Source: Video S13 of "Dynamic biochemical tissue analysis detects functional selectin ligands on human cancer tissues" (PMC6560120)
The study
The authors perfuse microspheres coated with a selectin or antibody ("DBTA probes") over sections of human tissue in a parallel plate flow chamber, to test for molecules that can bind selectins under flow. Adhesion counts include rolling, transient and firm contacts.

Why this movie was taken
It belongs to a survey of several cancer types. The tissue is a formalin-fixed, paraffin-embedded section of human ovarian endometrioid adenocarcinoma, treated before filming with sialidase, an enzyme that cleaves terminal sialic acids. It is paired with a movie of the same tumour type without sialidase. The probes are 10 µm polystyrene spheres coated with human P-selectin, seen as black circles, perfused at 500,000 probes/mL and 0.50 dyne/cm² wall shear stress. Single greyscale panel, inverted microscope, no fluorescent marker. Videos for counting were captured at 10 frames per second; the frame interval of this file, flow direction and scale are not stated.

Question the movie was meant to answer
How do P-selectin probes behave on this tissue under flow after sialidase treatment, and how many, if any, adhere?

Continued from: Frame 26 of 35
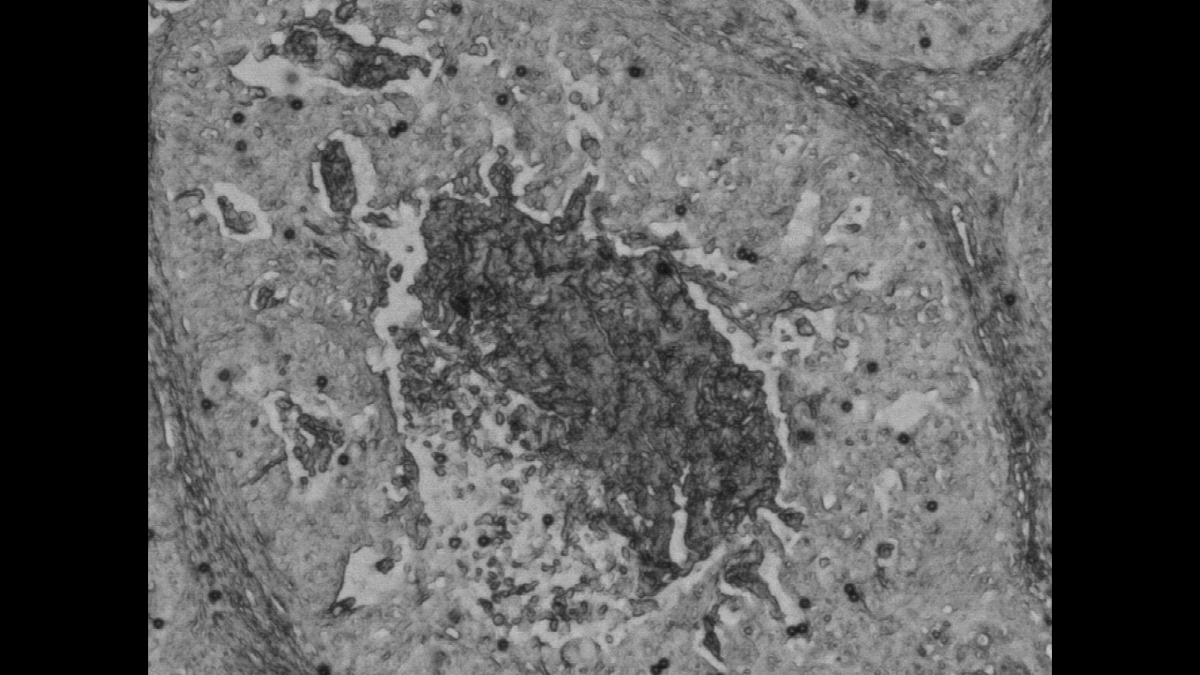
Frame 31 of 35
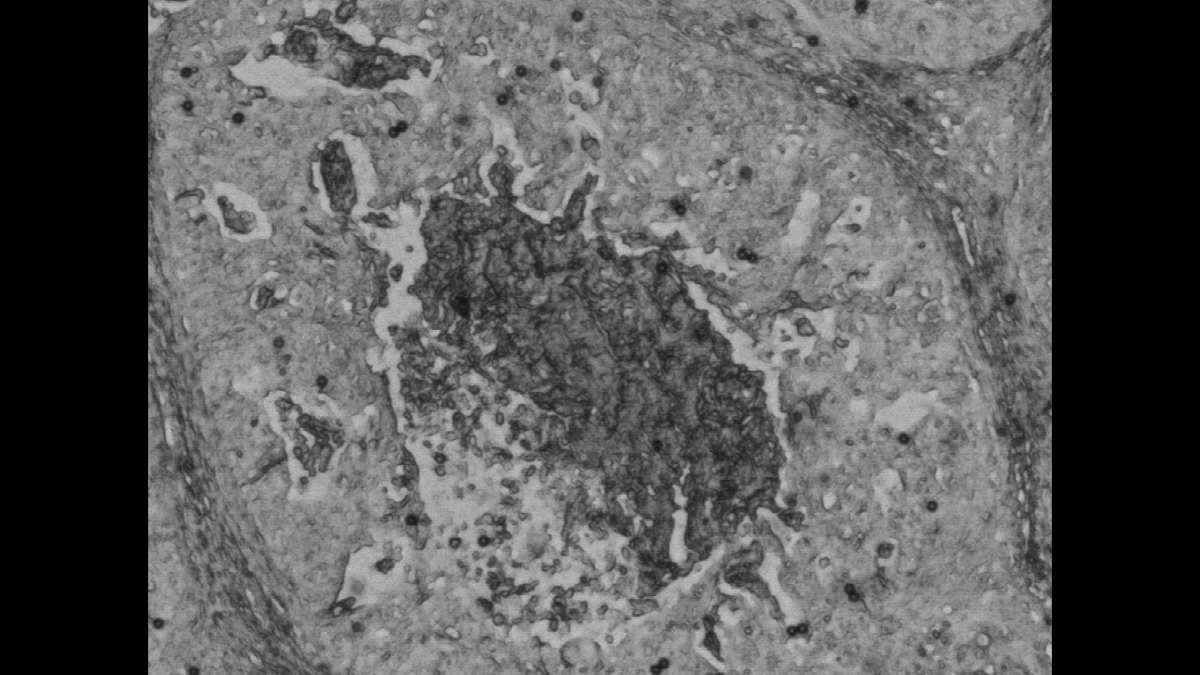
The tissue keeps its established contacts over this longer interval and retains none of the newcomers that can be followed. The single at the debris-filled gland's rim was not captured: that P-selectin probe crossed the debris and reached the epithelium beyond in two nearly equal steps of five to six diameters, probably travelling above ligand reach. The newcomer near the upper single is also gone, and a slow sphere came level with that held single, touching it for a frame, and drifted on at just over two diameters per frame.

The slower sphere in the loose cavity debris is the one the tissue caught and released earlier. It covers about thirteen more diameters, to the epithelial edge of the cavity, in steps of a little over two to three diameters and without a stop. Such variation may reflect small changes in its height over a rough surface; weak, fleeting bonds are possible, but there is no stop-and-go of rolling.

The upper epithelial pair, the single above the debris-filled gland, the cavity-debris single, the outer stromal single and the lower epithelial clusters all hold. These contacts are durable on the movie's timescale, yet durability alone cannot show whether sialidase-resistant ligands or nonspecific sticking anchor them.

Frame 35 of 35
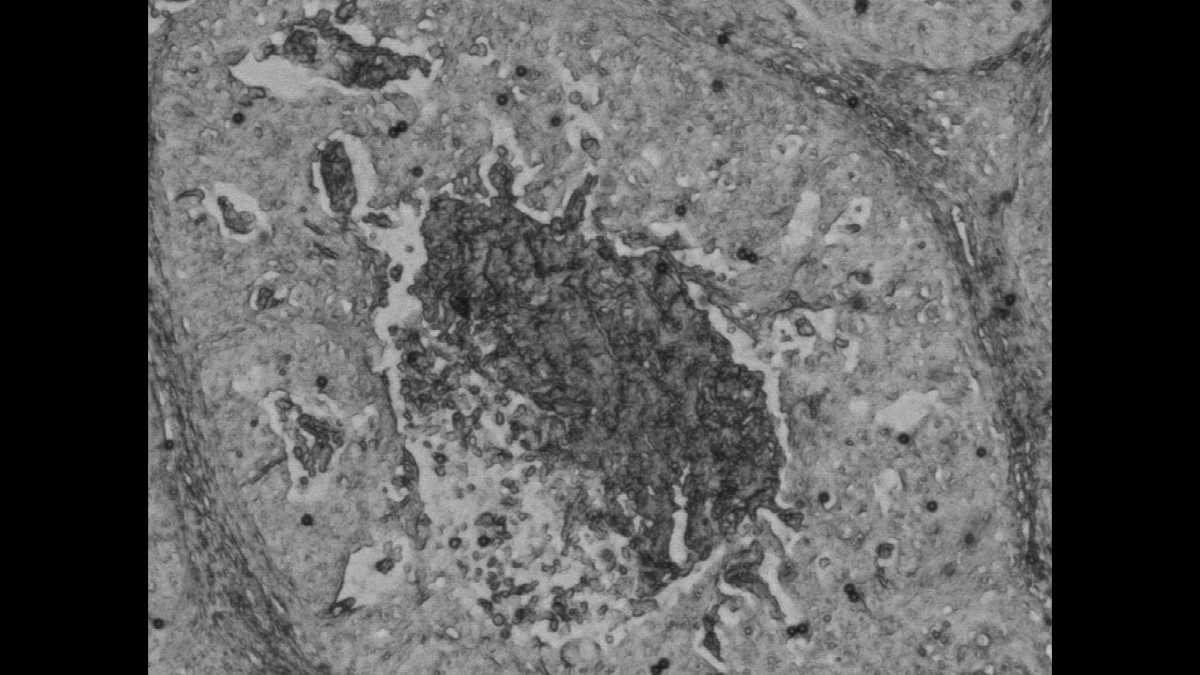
The tissue ends the movie much as it began, holding about two dozen P-selectin probes at sparse sites while the flow carries the rest away. The probe that was caught and released early did not bind again: it travelled nearly ten more diameters over epithelium, still about two and a half per frame. A sphere on the upper stroma drifted about eight diameters onto adjoining epithelium in similar steps. This steadiness on both tissues favours near-wall drift over rolling.

Above the cavity, a held epithelial single has apparently lost a neighbour, probably a passer-by or brief contact. A newcomer beside the outer stromal single cannot be judged in this last frame.

The upper epithelial pair, cavity-debris single and lower clusters endure, with no new firm arrest established. Sialidase treatment therefore leaves some durable adhesion, but only the untreated comparison could show how much was lost, and blocking or calcium-removal controls would be needed to separate sialidase-resistant ligands from nonspecific sticking.

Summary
The fixed tumour section can act only through its surviving surface chemistry: P-selectin probes stop where bonds or nonspecific contacts resist the shear, and otherwise drift on. From frame 1 to 35 (about 3.4 s if frames are 0.1 s apart; the interval is not stated), about two dozen probes kept their places without measurable creep. They sat mostly on tumour epithelium, with a few on or beyond stroma, one among the cavity debris and one at the necrotic mass's upper margin. Free probes crossed every compartment. The slowest moved about two to three diameters per frame, as expected for unbound spheres near the wall, and others, probably higher in the flow, moved nine or more, a few up to about eighteen. One probe was caught on epithelium at frames 5–6, held until frame 11, released by frame 12, and then followed across the cavity to frame 35 without stopping again. Other touching newcomers and spheres crossing gland recesses and debris were not retained. No rolling was seen.

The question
After sialidase, most P-selectin probes pass without visible capture. About two dozen stay firmly held throughout, and one clear transient adhesion lasts six to seven frames. Rolling was not seen, although contacts shorter than a frame could be missed. The paired untreated movie shows a very similar field of the same tumour type and looks different: many more probes lie on the tissue, and at each step about fifteen creep by less than a diameter, pausing and moving on, against fewer than one here by the same measure. This supports loss of rolling through removal of sialylated ligands, though each condition is one field and the sections differ. The movie cannot show whether the remaining contacts are selectin-specific, which needs calcium-removal, blocking-antibody and control-coated probes on treated tissue.

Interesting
First, the firmly held probes were there from the start, none joined them for good, and they did not creep at all. They may have attached during earlier, slower flow or settling, or may be stuck nonspecifically. I am confident of the pattern, not the cause. Filming from the onset of flow, then adding a calcium chelator, would test this.

Second, many held probes are pairs. Ligand could be patchy, held probes could catch others, or probes could aggregate beforehand; a doublet that apparently tumbles along one flow line in frames 15–18 hints at the last. My confidence in any one cause is low. Checking the suspension for aggregates and mapping repeat attachment sites would help.

Third, the necrotic mass and cavity debris hold only about two probes here, yet in the untreated movie the debris is one of the places where probes roll and linger most. The dead material therefore probably carries sialidase-sensitive ligand, perhaps on inflammatory cells or shed mucin, rather than lacking ligand altogether. Confidence is moderate for the contrast and low for its source. Replicate counts per compartment, with glycan and leukocyte staining, would test this.

